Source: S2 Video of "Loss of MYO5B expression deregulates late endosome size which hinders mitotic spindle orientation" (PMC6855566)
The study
The authors knock out MYO5B, which encodes the recycling endosome-associated motor protein myosin Vb, in human intestinal epithelial Caco-2 cells with CRISPR-Cas9, and examine mitotic cell division in fixed and live cells.

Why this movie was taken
It is the knockout half of a pair; S1 Video shows wild-type Caco-2 cells. The label reads "Caco-2 MYO5B-/-". Cells express β-tubulin-GFP (green, microtubules, including the spindle and any tubulin-positive bridge between daughter cells) and histone2B-mCherry (red, looking orange where it overlaps green; chromosomes). Single panel, x-y view, live laser scanning confocal imaging with a 40× oil objective, processed in Imaris. The methods give one image every 6 to 8 min; many of the file's frames are repeats. Scale bar 5 µm, lower left. The clock at lower right runs from 0 to about 6 h 56 min (last minute digit hard to read). According to the caption, an arrow in the video marks the cytokinesis bridge.

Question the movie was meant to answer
How does cytokinesis proceed in a cell without MYO5B, and how long does it take, judged by the tubulin-positive bridge?

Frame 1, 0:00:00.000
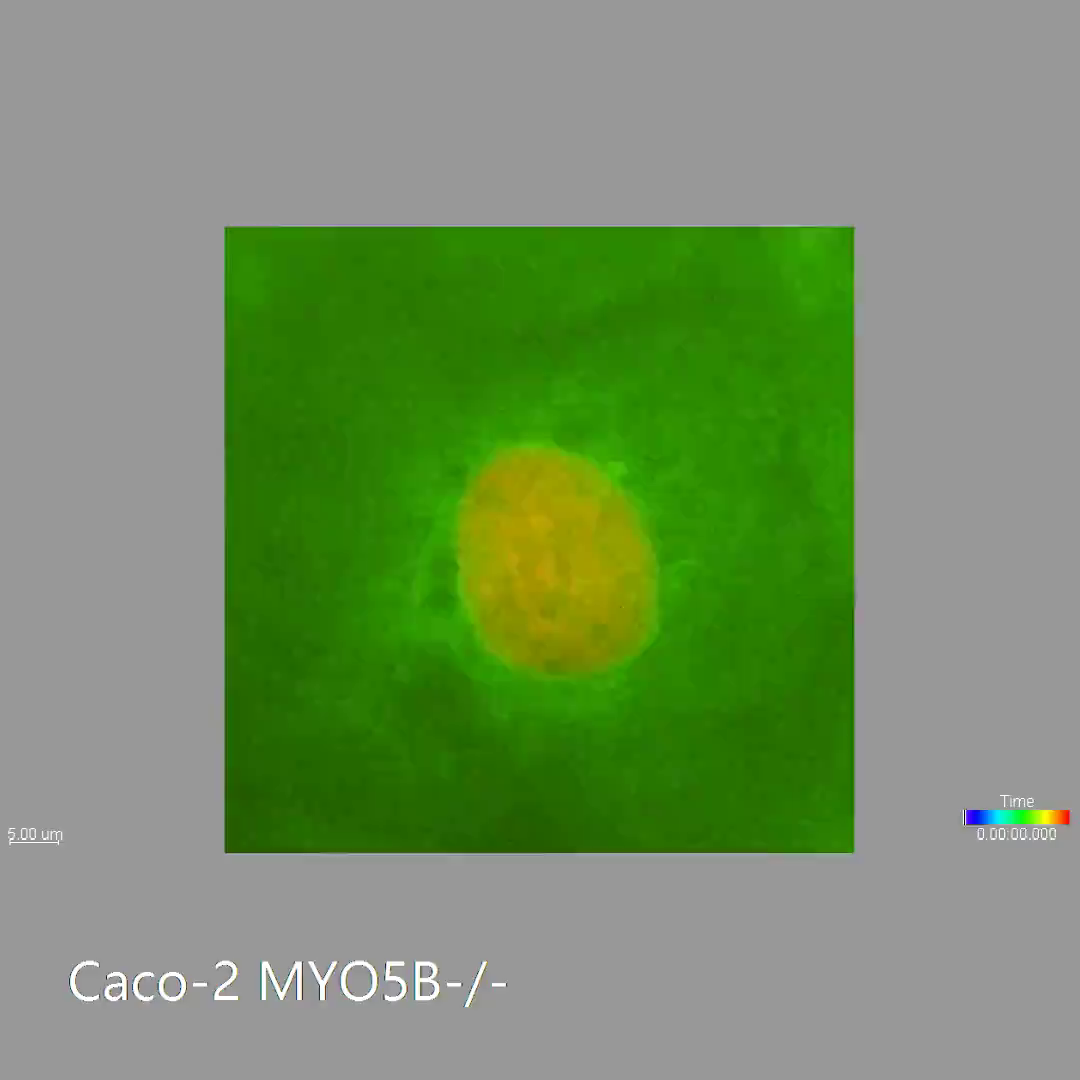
This Caco-2 cell, an intestinal epithelial cell lacking myosin Vb, is still before nuclear envelope breakdown. Its H2B-mCherry chromatin fills one smooth oval nucleus, roughly 20 by 24 µm, mottled but without separate condensed chromosomes. Tubulin-GFP is diffuse through the cytoplasm and stronger around the nuclear rim, with a few faint filaments beside it and no spindle. A small tubulin-rich spot on the nuclear edge could be a centrosome. The cell is therefore in interphase, perhaps late G2 given that it was chosen for a division movie, though early prophase cannot be excluded.

In dividing cells generally, microtubules rebuild into a bipolar spindle, chromosomes align and separate, and an actomyosin ring pinches the cell down onto the midzone microtubules. These become a tubulin-rich bridge around the midbody, which persists until ESCRT-III cuts the membrane. Recycling endosomes carrying Rab11 deliver membrane and regulators to the furrow and bridge. Myosin Vb binds Rab11 and moves these endosomes along actin, so its loss might plausibly alter furrowing, bridge stability or abscission timing.

The movie tests this through the bridge's appearance and lifetime. Neither actin, membrane nor endosomes are labelled, so tubulin loss will only approximate the final membrane cut.

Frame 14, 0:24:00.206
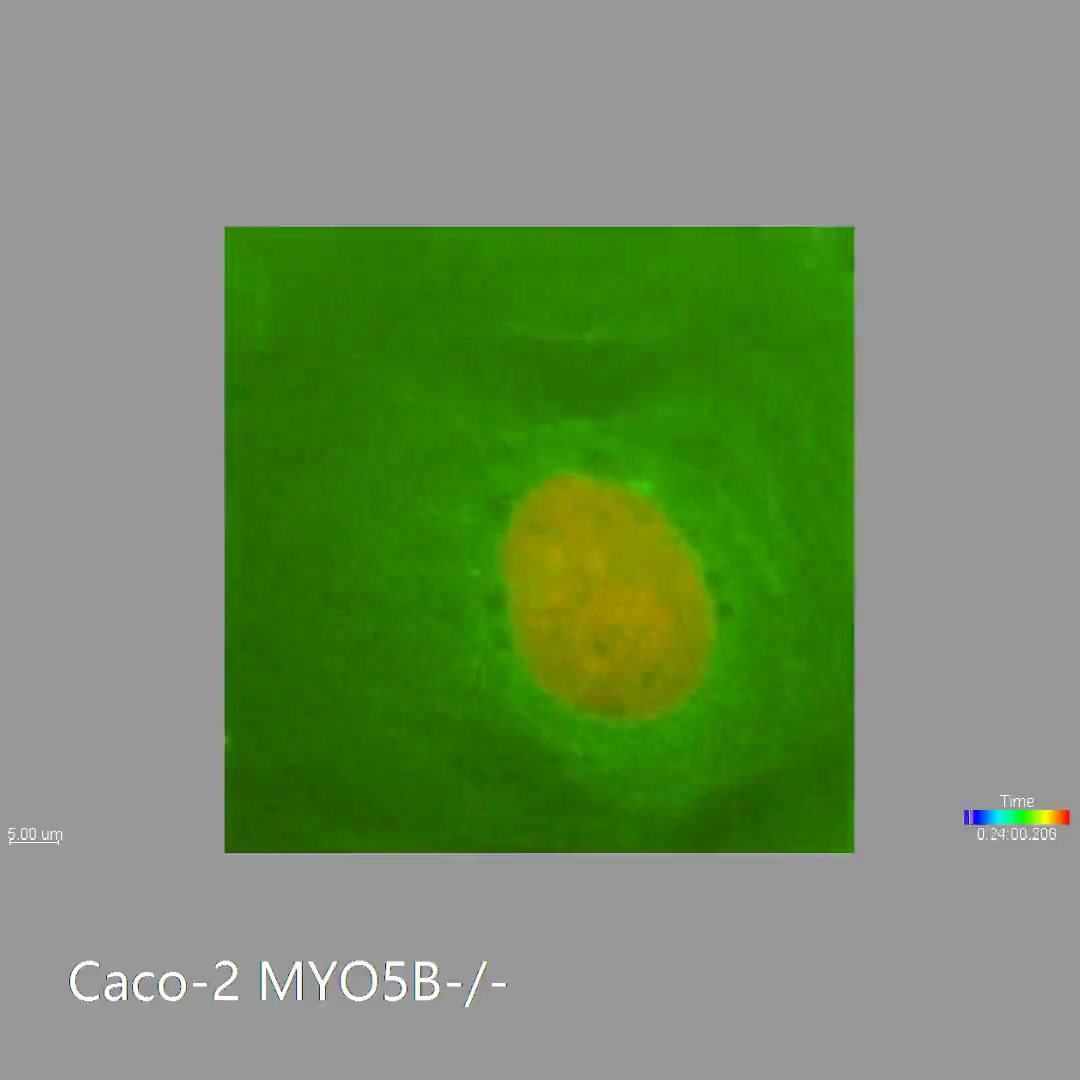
The cell is still before nuclear envelope breakdown after 24 minutes, so none of the steps that might need myosin Vb in cytokinesis has begun. Its H2B-mCherry chromatin remains finely mottled inside a smooth, intact oval, with no condensed threads, which favours interphase (possibly G2) over the early prophase left open before.

A tubulin-rich spot stays at the same shoulder of the nucleus as the nucleus shifts by about 6 µm, which strengthens the centrosome reading. At 0:16 a second spot lay about 7 µm farther along that shoulder, although only one is distinct at 0:24. The pair could be duplicated centrosomes lying close together, as in G2, with one slipping out of this plane. Faint, curved microtubules now show around the nucleus, mainly on the centrosome side and beneath it, as expected of an interphase array rather than a spindle.

The nuclear profile is about a tenth larger, now roughly 20 by 26 µm. This could be growth or flattening, but a change in focal level would look the same. The shift could likewise be cell movement or stage drift.

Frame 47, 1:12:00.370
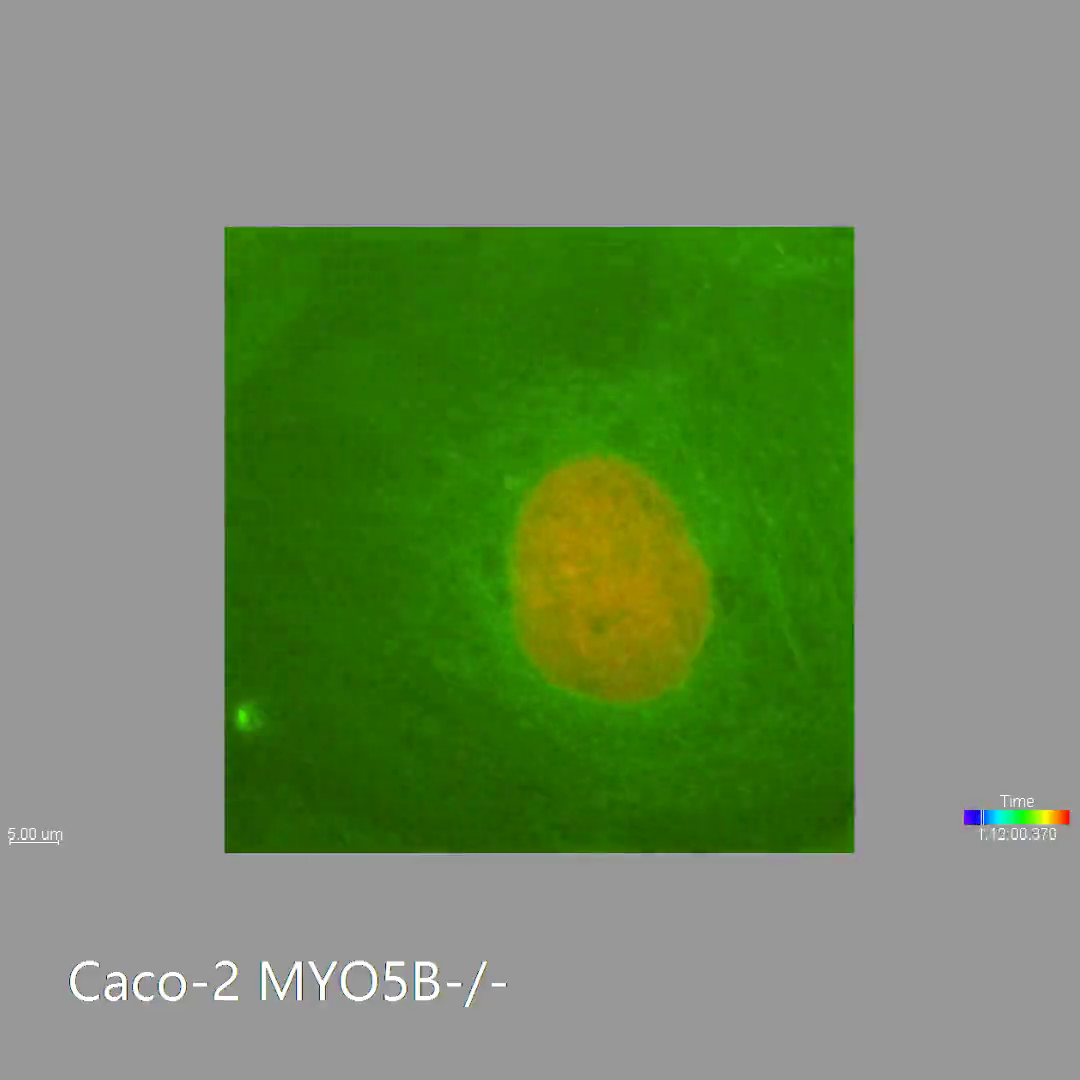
The cell remains in interphase, possibly G2, but its two centrosomes have probably moved apart. Two tubulin-rich foci shared one shoulder of the nucleus at 0:40 to 0:48, about 4 and then 7 µm apart. A focus then lay over the nuclear top at 0:56 and at the opposite shoulder by 1:04, while another stayed on the original side. This would be about 6 to 9 µm per 8 minutes, plausible for motor-driven separation along the nuclear envelope. The foci are faint and 8 minutes pass between images, so their identity from one to the next is inferred.

The nucleus also deformed. A shallow dent formed below the original shoulder at about 0:48, was deepest at 0:56 and has largely smoothed out. The remaining focus lay at this dent at 0:56 to 1:04, which favours local pushing or pulling by microtubules, although actomyosin pressure could contribute.

H2B-mCherry chromatin is still finely mottled, its nuclear outline continuous, and long microtubules still run beside it, so no spindle has begun to form. A compact tubulin-bright body has come in from the field edge by 2 to 3 µm, while the nucleus shifted less than 2 µm; shared drift may explain only part of this. It could be a midbody remnant from an earlier division, but is not this undivided cell's bridge.

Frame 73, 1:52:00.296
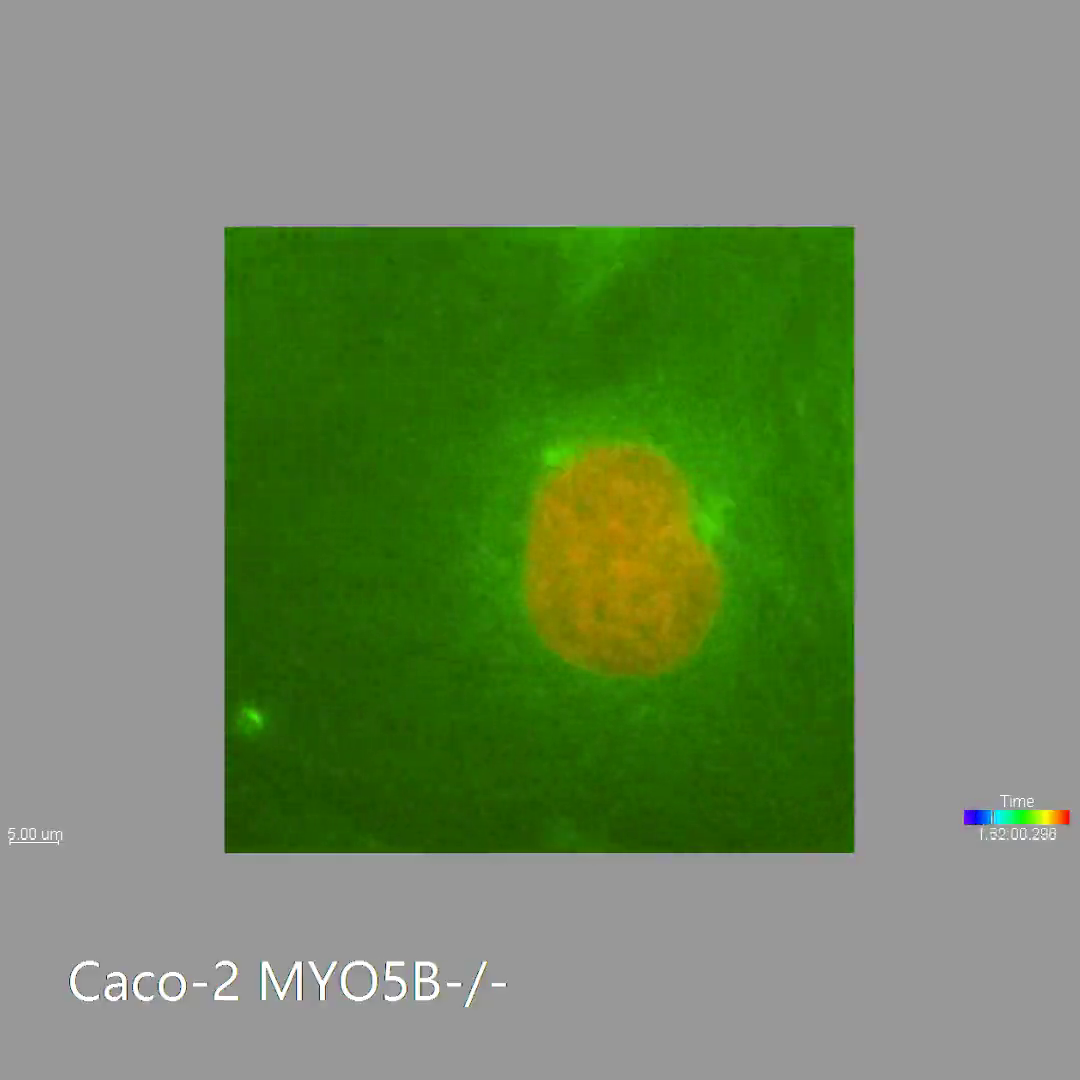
The cell has most likely entered prophase, with its centrosomes maturing into two spindle poles. Two tubulin-rich foci now flank the nucleus, about 17 µm apart: one on the shoulder that a focus had reached by 1:04, the other in a renewed dent below the original centrosomes' shoulder. Both brightened sharply between 1:44 and 1:52, roughly doubling over their surroundings, which strengthens the centrosome-separation reading, although a focal change may add to the suddenness.

The long microtubules beside the nucleus have faded, consistent with mitotic kinases dismantling the interphase array and boosting nucleation at the centrosomes. H2B-mCherry chromatin is coarser, after a slow rise in texture since about 1:20, and the dark, possibly nucleolar, gap has shrunk to small specks, suggesting early condensation. The nuclear outline is still continuous, so envelope breakdown is not evident.

In other cells, dynein and centrosomal microtubules indent the prophase envelope; that probably explains the dent. Losing myosin Vb has not prevented centrosome separation here, but cytokinesis remains untested.

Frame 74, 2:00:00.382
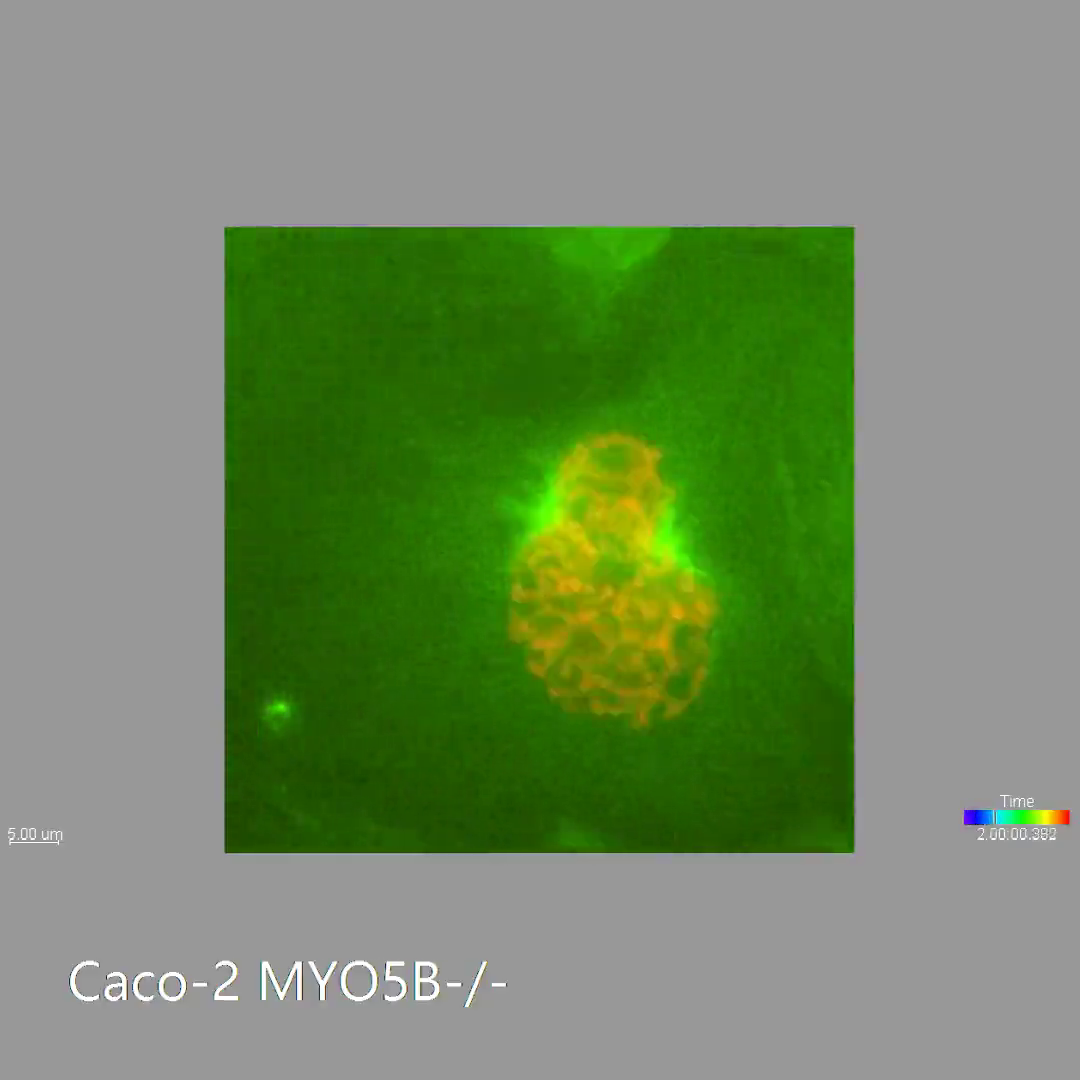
The cell has clearly entered mitosis and is now in late prophase or at the start of prometaphase, confirming the prophase reading. Within 8 minutes its H2B-mCherry chromatin has condensed from coarse mottling into distinct threads with clear gaps, probably through condensin activity under rising CDK1.

Both centrosomes have become stronger microtubule asters, the left one with fibres radiating outward. They face each other across a waist about 12 to 13 µm wide, dividing the nucleus into a small and a large lobe. The second dent appeared as the asters came closer, from about 17 to 13 µm apart, so they are probably pressing or being pulled into the nuclear surface, perhaps by envelope-bound dynein.

Chromosomes still trace a rounded boundary, suggesting attachment to an envelope or its remains. Tubulin signal between the threads could mean envelope breakdown has begun, but microtubules above or below would look similar. Condensation and aster growth proceed here without myosin Vb.

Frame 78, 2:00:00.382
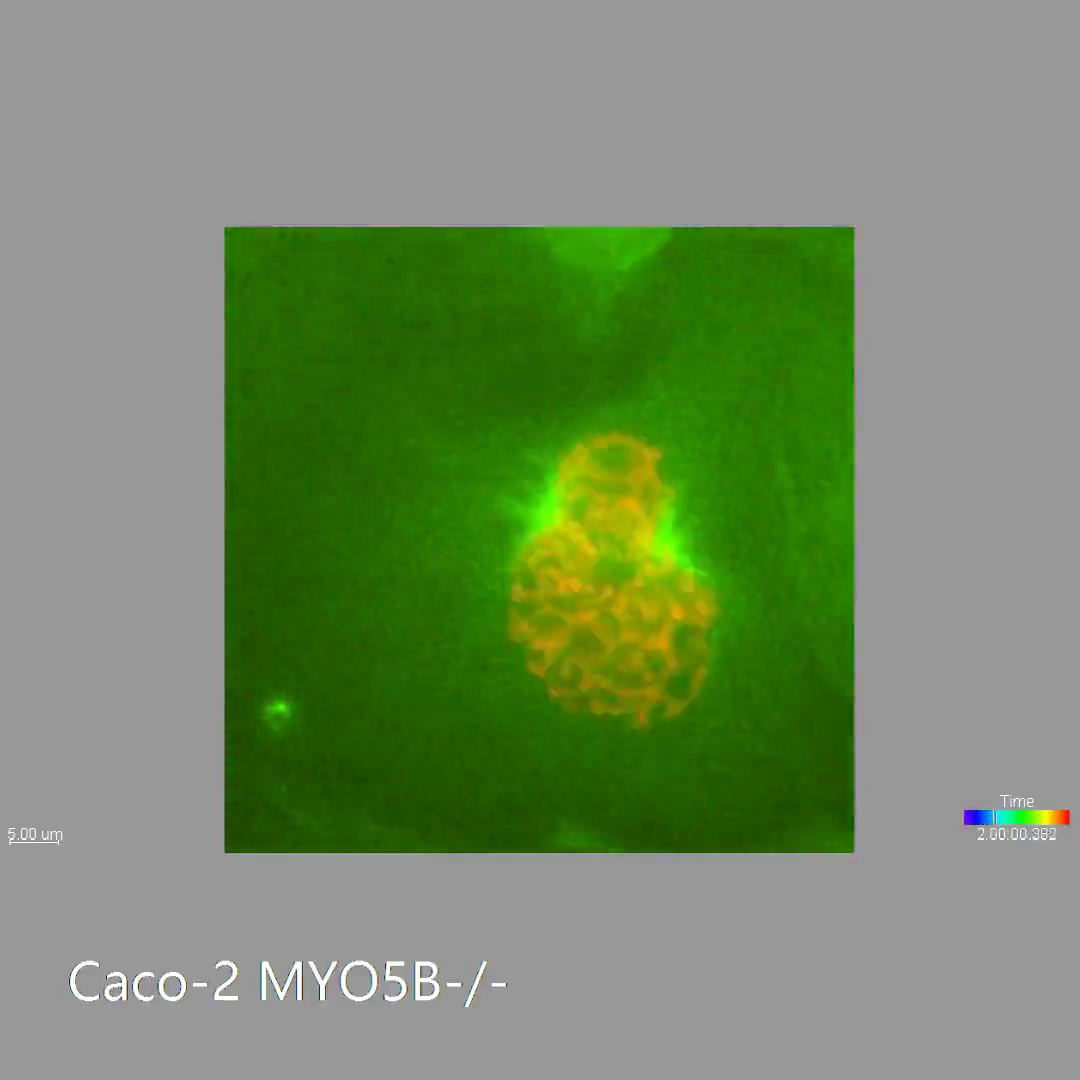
The cell has not advanced, because the clock still reads 2:00:00.382 and this is the same time point shown again. The condensed H2B-mCherry threads, the two-lobed nuclear outline and the paired tubulin asters at its waist are unchanged. The stillness therefore says nothing about mitotic speed and is not a sign that cells lacking myosin Vb pause at late prophase or the start of prometaphase.

Whether the nuclear envelope has broken down remains open. The next new image could help settle it: chromosomes leaving the rounded boundary, with microtubules filling the space between the asters, would favour breakdown and spindle assembly.

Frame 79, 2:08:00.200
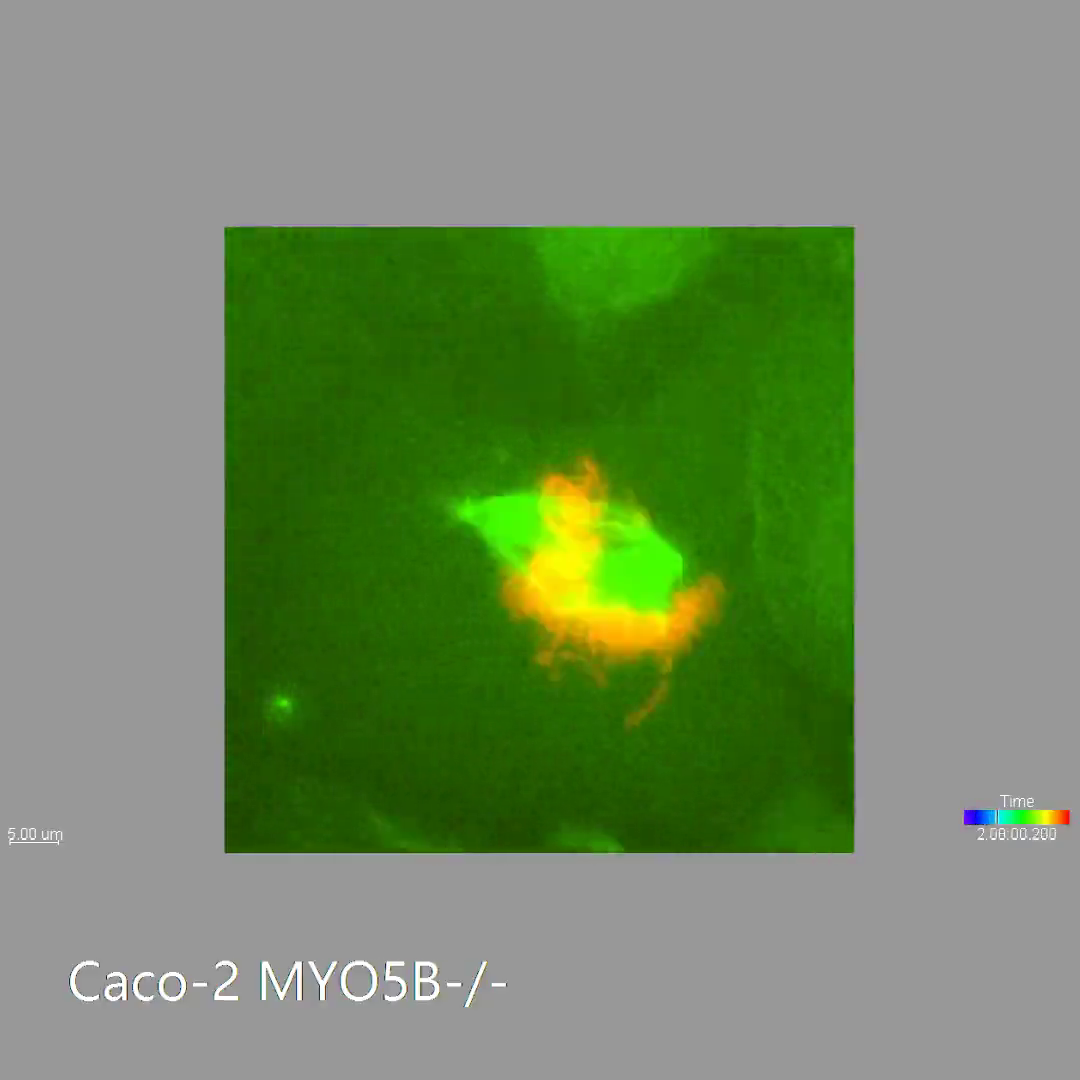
The cell has entered prometaphase: the nuclear envelope has broken down, settling the open question, and microtubules have invaded the chromosome space to build a bipolar spindle. Within 8 minutes the two asters became dense half-spindles, with poles moving from about 13 to 22 µm apart, probably driven by kinesin-5 sliding antiparallel microtubules and dynein pulling at the cortex. The left pole is focused; the blunter right one may lie partly outside this plane.

The H2B-mCherry chromosomes have left their rounded boundary and compacted. Some already form a band across the spindle middle, while many still line the lower flank and curl toward the right pole, with one arm trailing outward. That side held the larger nuclear lobe, so these are probably chromosomes still being captured and congressed, normal for this stage rather than evidence of a myosin Vb defect.

Spindle assembly thus proceeds without myosin Vb; cytokinesis has not begun.

